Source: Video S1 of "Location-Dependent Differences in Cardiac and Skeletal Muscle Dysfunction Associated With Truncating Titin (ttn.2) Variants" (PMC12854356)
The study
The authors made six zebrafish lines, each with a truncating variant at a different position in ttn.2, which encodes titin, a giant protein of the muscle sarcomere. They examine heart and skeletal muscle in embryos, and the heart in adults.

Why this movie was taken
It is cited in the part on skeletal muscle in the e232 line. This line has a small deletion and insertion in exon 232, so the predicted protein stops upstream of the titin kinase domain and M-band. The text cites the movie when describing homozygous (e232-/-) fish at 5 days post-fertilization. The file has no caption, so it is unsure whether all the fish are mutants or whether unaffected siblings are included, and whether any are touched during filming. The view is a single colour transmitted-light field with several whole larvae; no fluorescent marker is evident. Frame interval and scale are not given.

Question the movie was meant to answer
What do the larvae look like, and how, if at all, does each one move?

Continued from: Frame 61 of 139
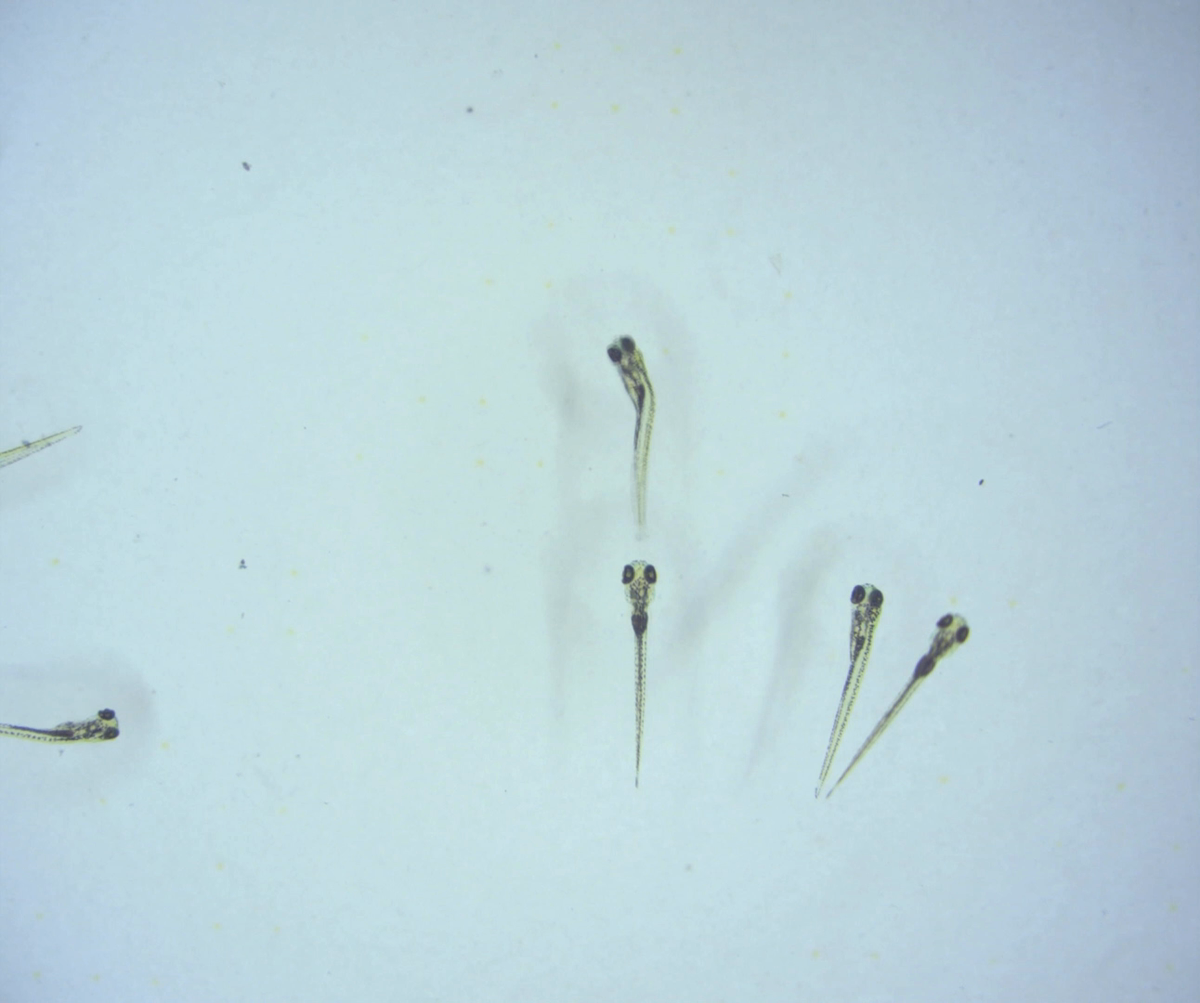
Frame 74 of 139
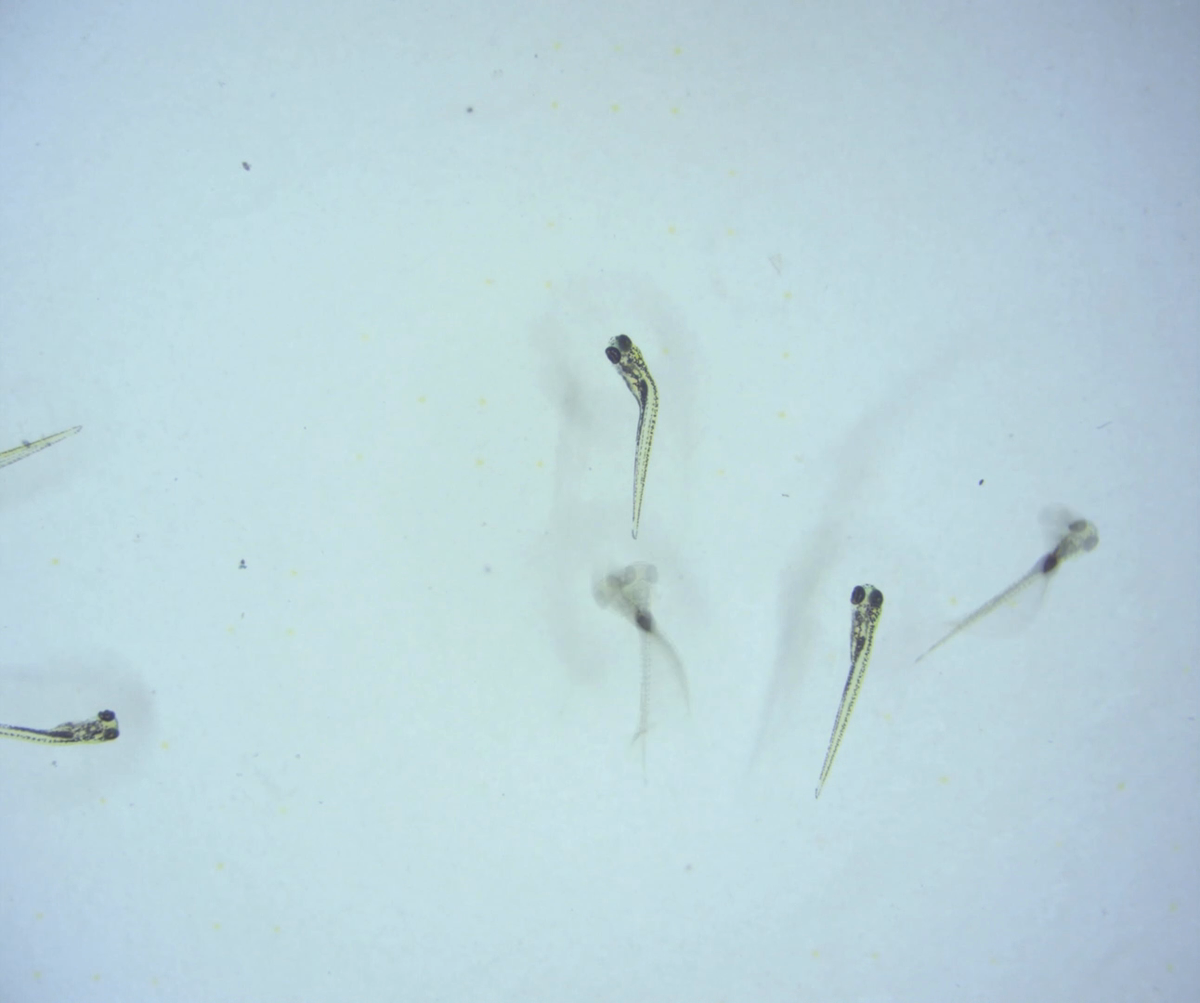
The two upright larvae fire their trunk muscle again, first one alone and then both together. The right-hand one beats hard at frame 63, its tail blurred into an arc, and veers about 15° to its right. It advances roughly half a body length by frame 65, then coasts about a fifth more with its tail straight. At frame 74 both upright larvae swing their heads leftward within one exposure, leaving overlapping images of resting and turned bodies. Such speed suggests strong, rapid activation of fibres along one flank. The exact coincidence favours a shared trigger again, perhaps a vibration startle, although the lone bout shows that not all starts need one.

The central larva's tail is sharp and still from about frame 63, and its bend settles back to about 35°, so its earlier movement was brief; whether it was active remains unresolved. It, the tilted larva and the curved one at the edge show no visible response at frame 74. If the trigger reached them, sensing, motor drive or muscle could be at fault, or a response may come later.

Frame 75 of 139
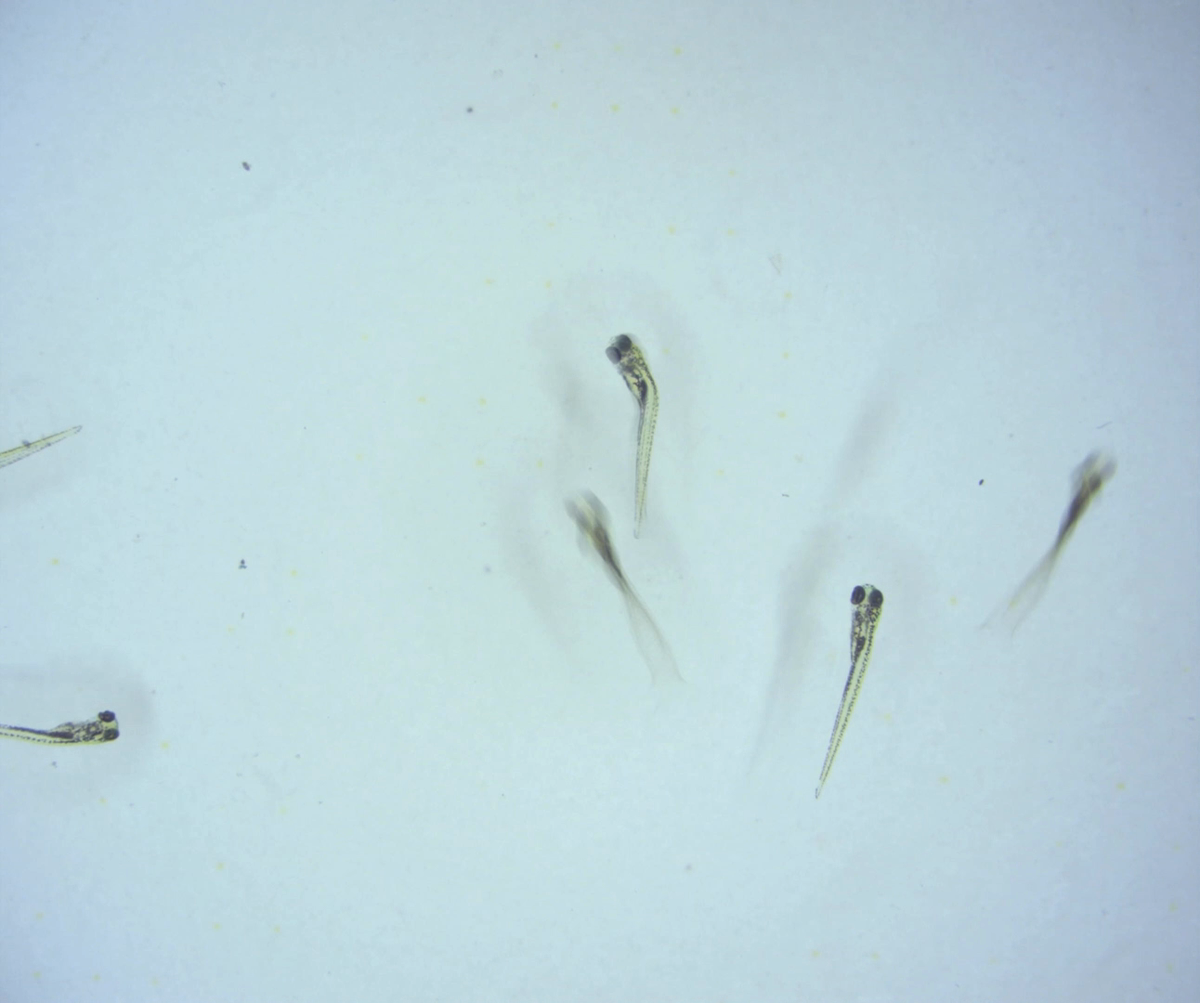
Both upright larvae convert their sharp leftward turns into forward thrust, so each initial bend is followed by rhythmic swimming. By frame 75 each points about 25° to the left of its resting heading, and each has moved roughly a third of a body length. Each tail is blurred into a narrow fork, probably the two extremes of left-right beats, as spinal circuits activate the flanks in alternation. A turn followed by a propulsive burst, matched in both fish, fits a startle to a shared trigger, though frame timing is too coarse to identify a Mauthner-driven escape.

The central larva now begins to move as well, one frame after the turns: its head blurs into a double image, its trunk and tail soften, and the bend behind the head looks slightly shallower. The left swimmer has just run alongside its tail, so displaced water could explain this, but movement of the head, the part farthest from the swimmer, leaves room for a late or flow-evoked contraction. The tilted larva and the one at the edge still show no swimming, so no delayed response has appeared in them within one frame.

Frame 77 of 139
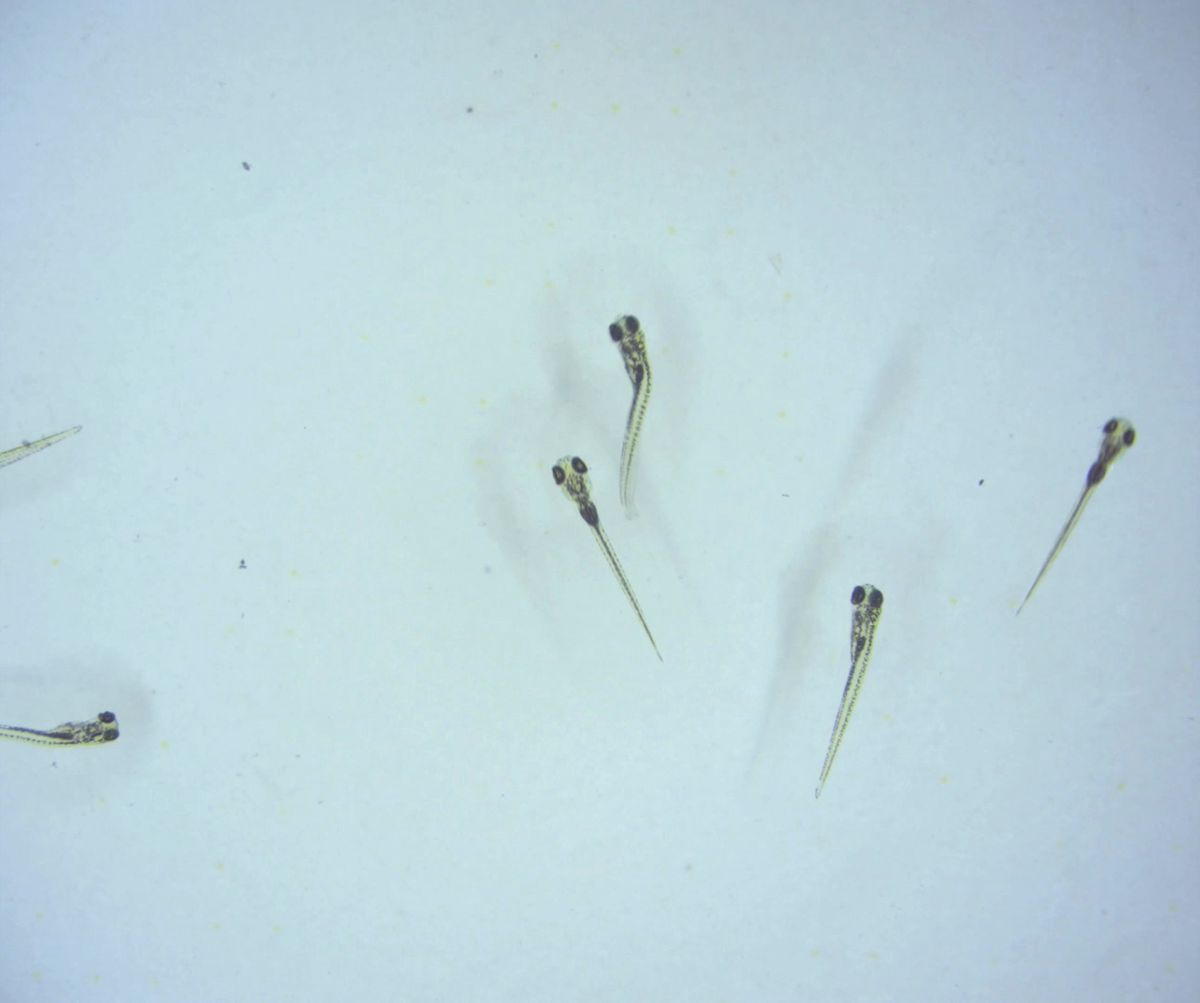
The central larva now makes its clearest movement so far, probably a weak swimming effort that also rolls its body. It advances about 10% of a body length, its head blurred at frame 76, and by frame 77 its two eyes have separated, so its back has turned partly upward. Its tail has swung toward the neighbouring swimmer and its tip is still blurred as that swimmer slows, which favours some trunk contraction, perhaps evoked by the disturbance. Displaced water could still explain part of it. The bend behind the head looks shallower, as a fixed ventral curve would when seen more from above, so this need not mean that it has straightened.

Both upright larvae end their burst by frame 76, tails straight, and slow to a short glide, back-up, so their flank fibres have relaxed. The tilted larva and the one at the edge still make no visible response, making a delayed startle in them less likely.

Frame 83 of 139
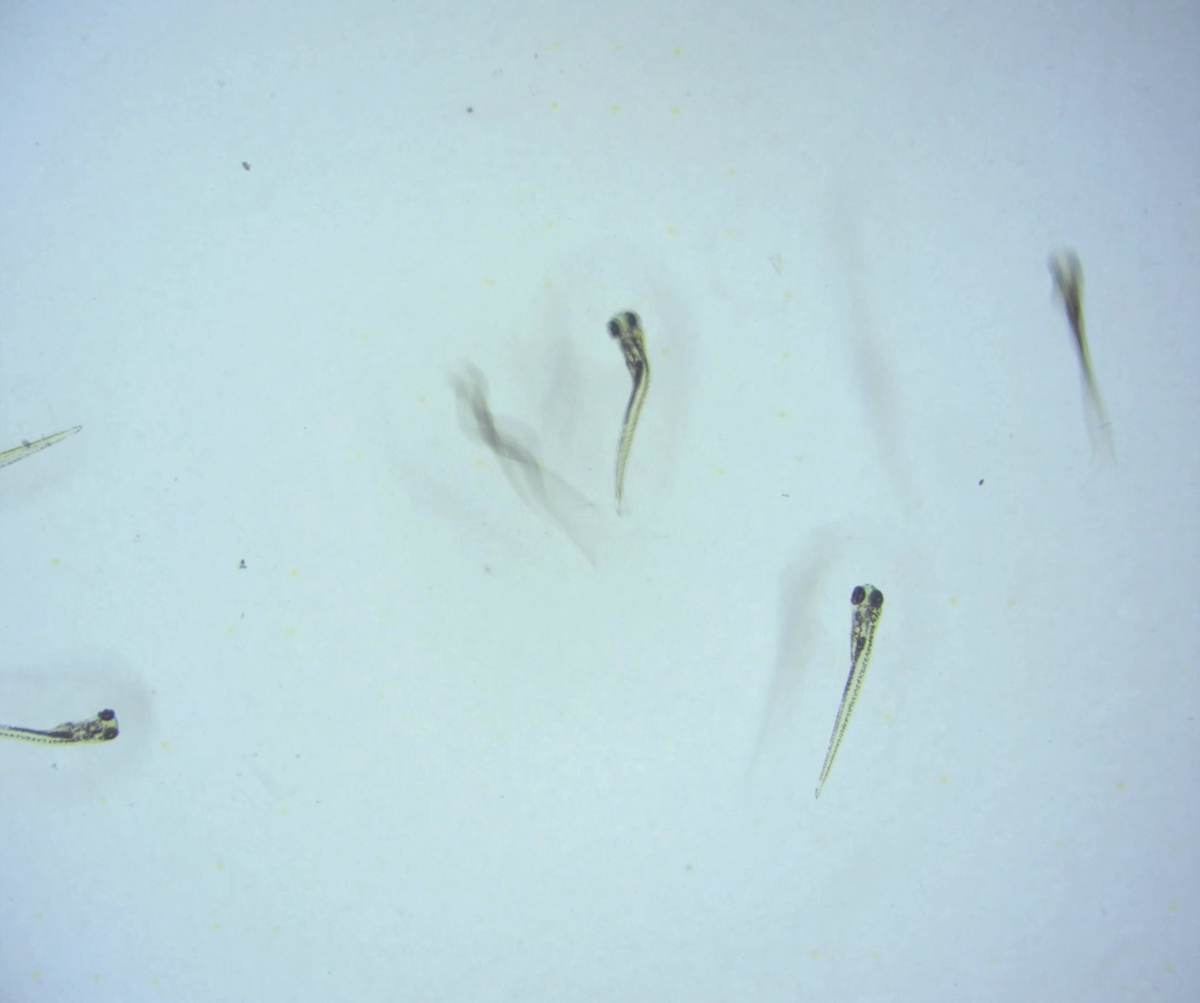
The two upright larvae fire another bout about one frame apart, and the central larva contracts at the same time. After creeping forward slightly at rest, the right-hand larva turns about 40° to its left at frame 82, and by frame 83 its tail beats in a narrow fork, its body about two thirds of a length from where it rested. The left one is still at frame 82, then by frame 83 it has covered roughly half a body length, its tail blurred into crossing arcs.

Before this the central larva lies still with its tail sharp. Its bend settles back to about 35° by frame 79 while its eyes draw together only slightly, so rolling onto its side explains at most part of that change; elastic recoil of a fixed ventral curve would also fit. At frame 82 its rear trunk and tail blur, while the neighbour beside it has not yet moved, and at frame 83 its whole body is blurred from head to tail. That neighbour's wake cannot have started this movement, so it is probably the central larva's own contraction, spontaneous or set off by the trigger that roused the right-hand larva. It gains almost no ground by frame 83. The tilted larva and those at the edge again make no clear stroke.

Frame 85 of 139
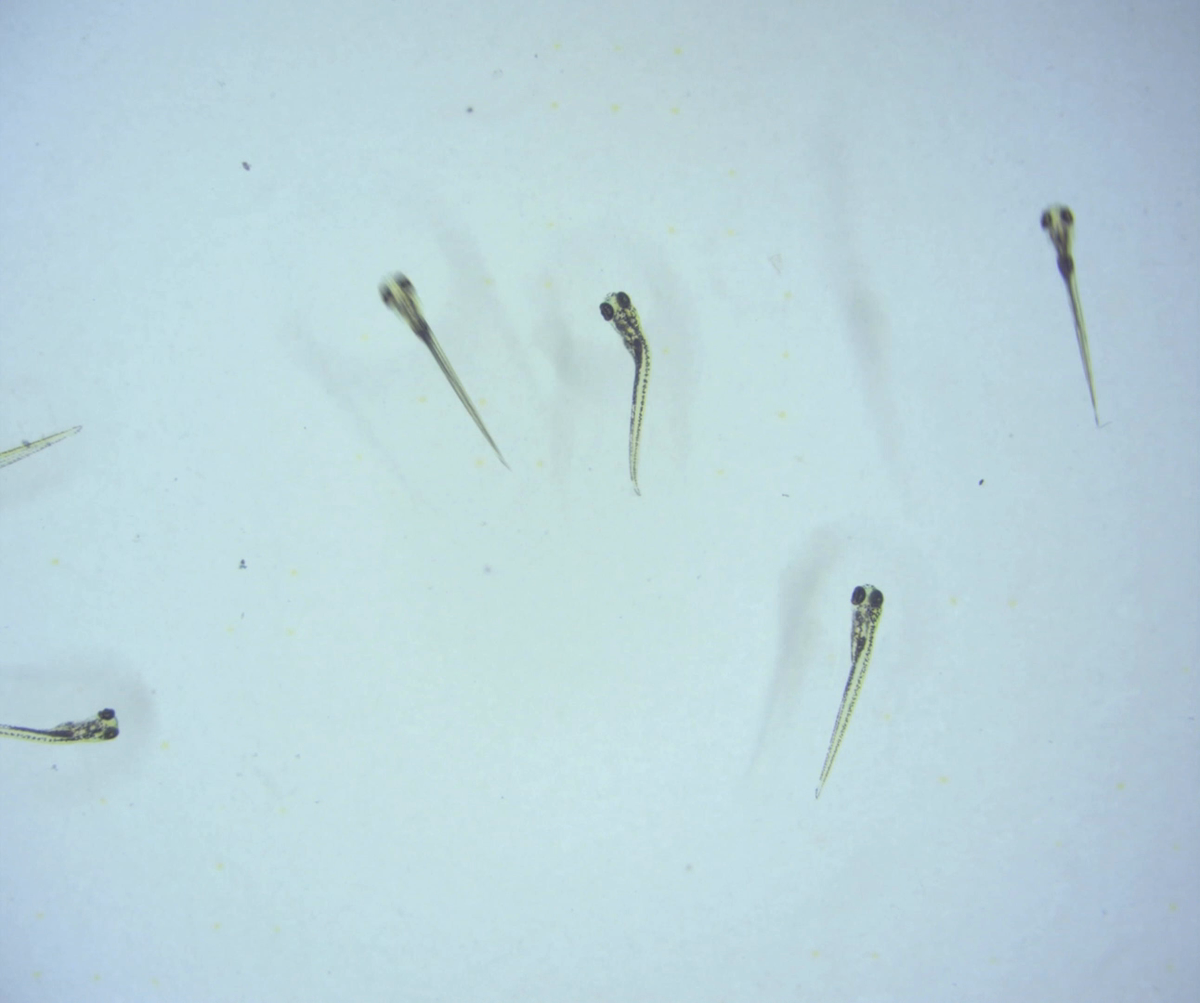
The central larva carries on with the swimming effort it began at frame 82. At frame 84 its rear trunk and tail blur into a narrow fan, and by frame 85 most of the body is sharp again, the tail shifted away from the swimmer and the head about 10% of a body length farther headward than before the effort. Its neighbour's flow could push the tail aside, but the effort began before that neighbour moved, and a fan of tail positions with headward travel favours active flank contractions. Its muscle therefore probably contracts and relaxes, but with little thrust. Weak force and a curved, tilted body would both waste the stroke. The bend flattens slightly, to about 30° during the fan, and is nearly back to its resting depth by frame 85, its flank still exposed.

The upright larvae finish their bout. The left one gains more than half a body length, mostly by frame 84, and the right one about a quarter, both ending straight-tailed and back-up. In the same few frames they travel several times as far as the central larva. The tilted larva and those at the left edge show no response, so the trigger may be local or their threshold higher.

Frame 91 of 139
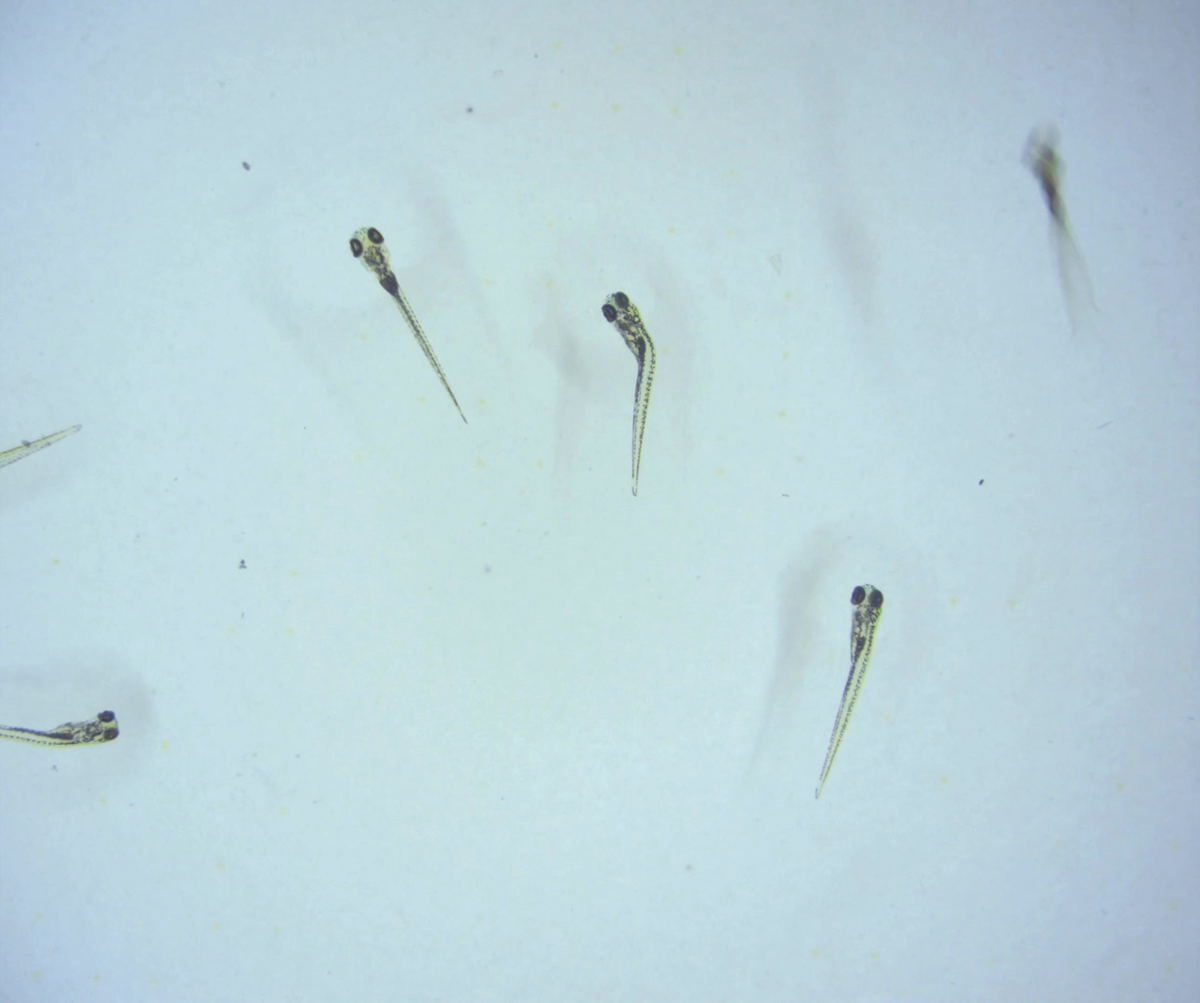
The two upright larvae coast after their shared burst, then the right-hand one alone fires its trunk muscle again. The left one slips forward about a quarter of a body length, mostly by frame 88, as drag slows it, its tail straight and its back uppermost. The right one glides about 15% until frame 90. At frame 91 it surges about another 20% with little change of heading, its tail blurred into a fan by beating. Its neighbour does not join in, so this bout is probably spontaneous or locally triggered, and its muscle recovers within a few frames.

The central larva makes no further stroke. Its tail tip holds its place while its eyes draw slightly closer and its bend looks a little deeper, so it is settling back onto its side, as it did after its previous effort. This repetition supports a fixed curvature and an inability to hold balance once beating stops. The tilted larva and those at the left edge remain still, which shows inactivity but not paralysis.

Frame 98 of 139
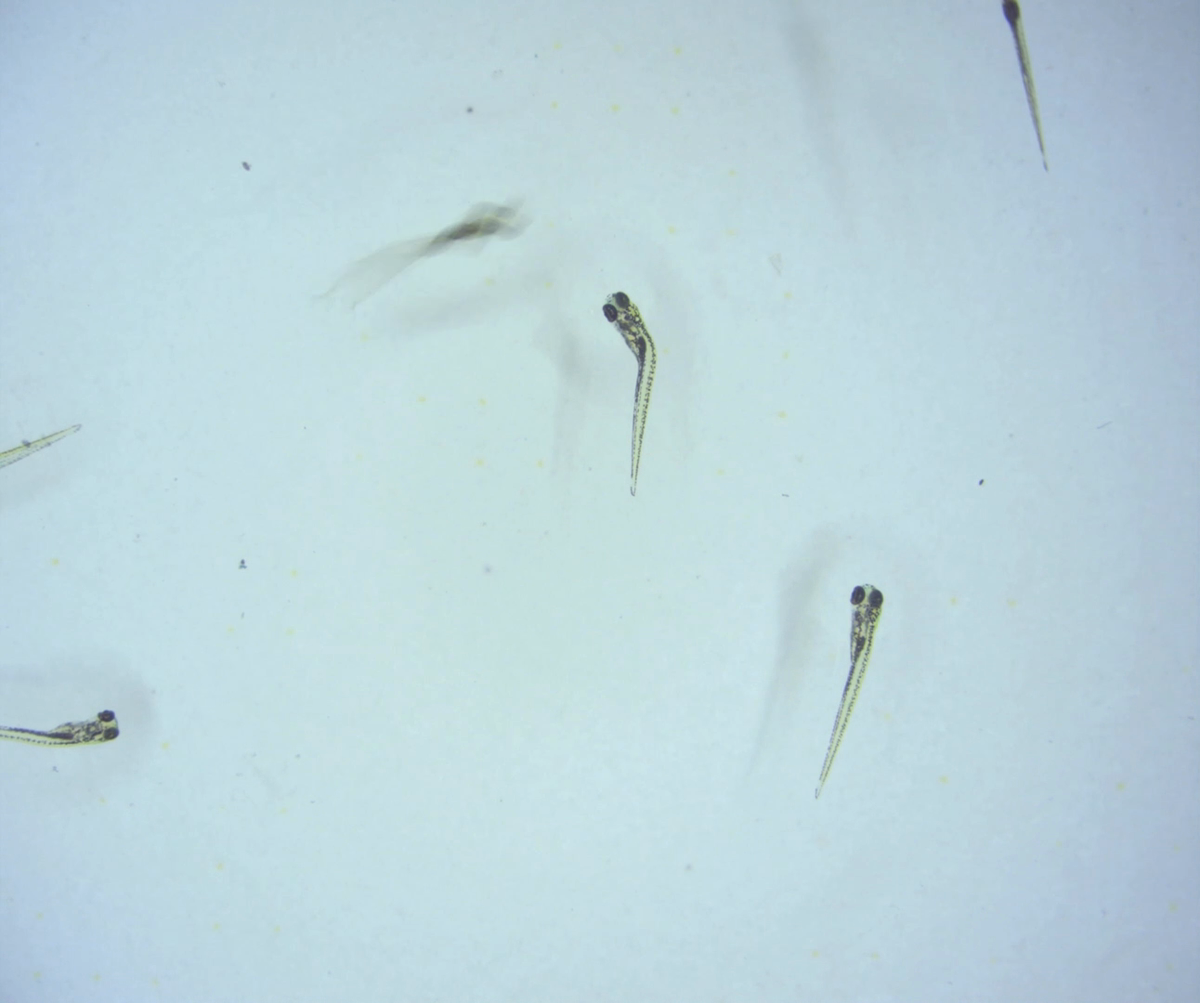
The upright larva beside the central one makes its sharpest turn yet, and makes it alone, showing how strongly and quickly its trunk muscle can bend the body. It stays still through frame 96, apart from a slow drift. At frame 97 head and tail smear across several positions in one exposure, and by frame 98 it points about 100° to the right of its resting heading, its mid-body nearly half a body length from where it rested, its tail still beating. A large turn followed by propulsion resembles an escape, but a spontaneous turn could look similar at this frame rate, and no trigger is visible.

The right-hand upright larva stops beating by frame 93 and glides, straight-tailed, until only its rear remains in view. It does not join the turn, which argues against a shared trigger for this bout.

The swimmer now heads across the front of the central larva, which keeps its bend and a sharp, still tail. The tilted larva and those at the left edge are also still, though any delayed response would not yet be visible.

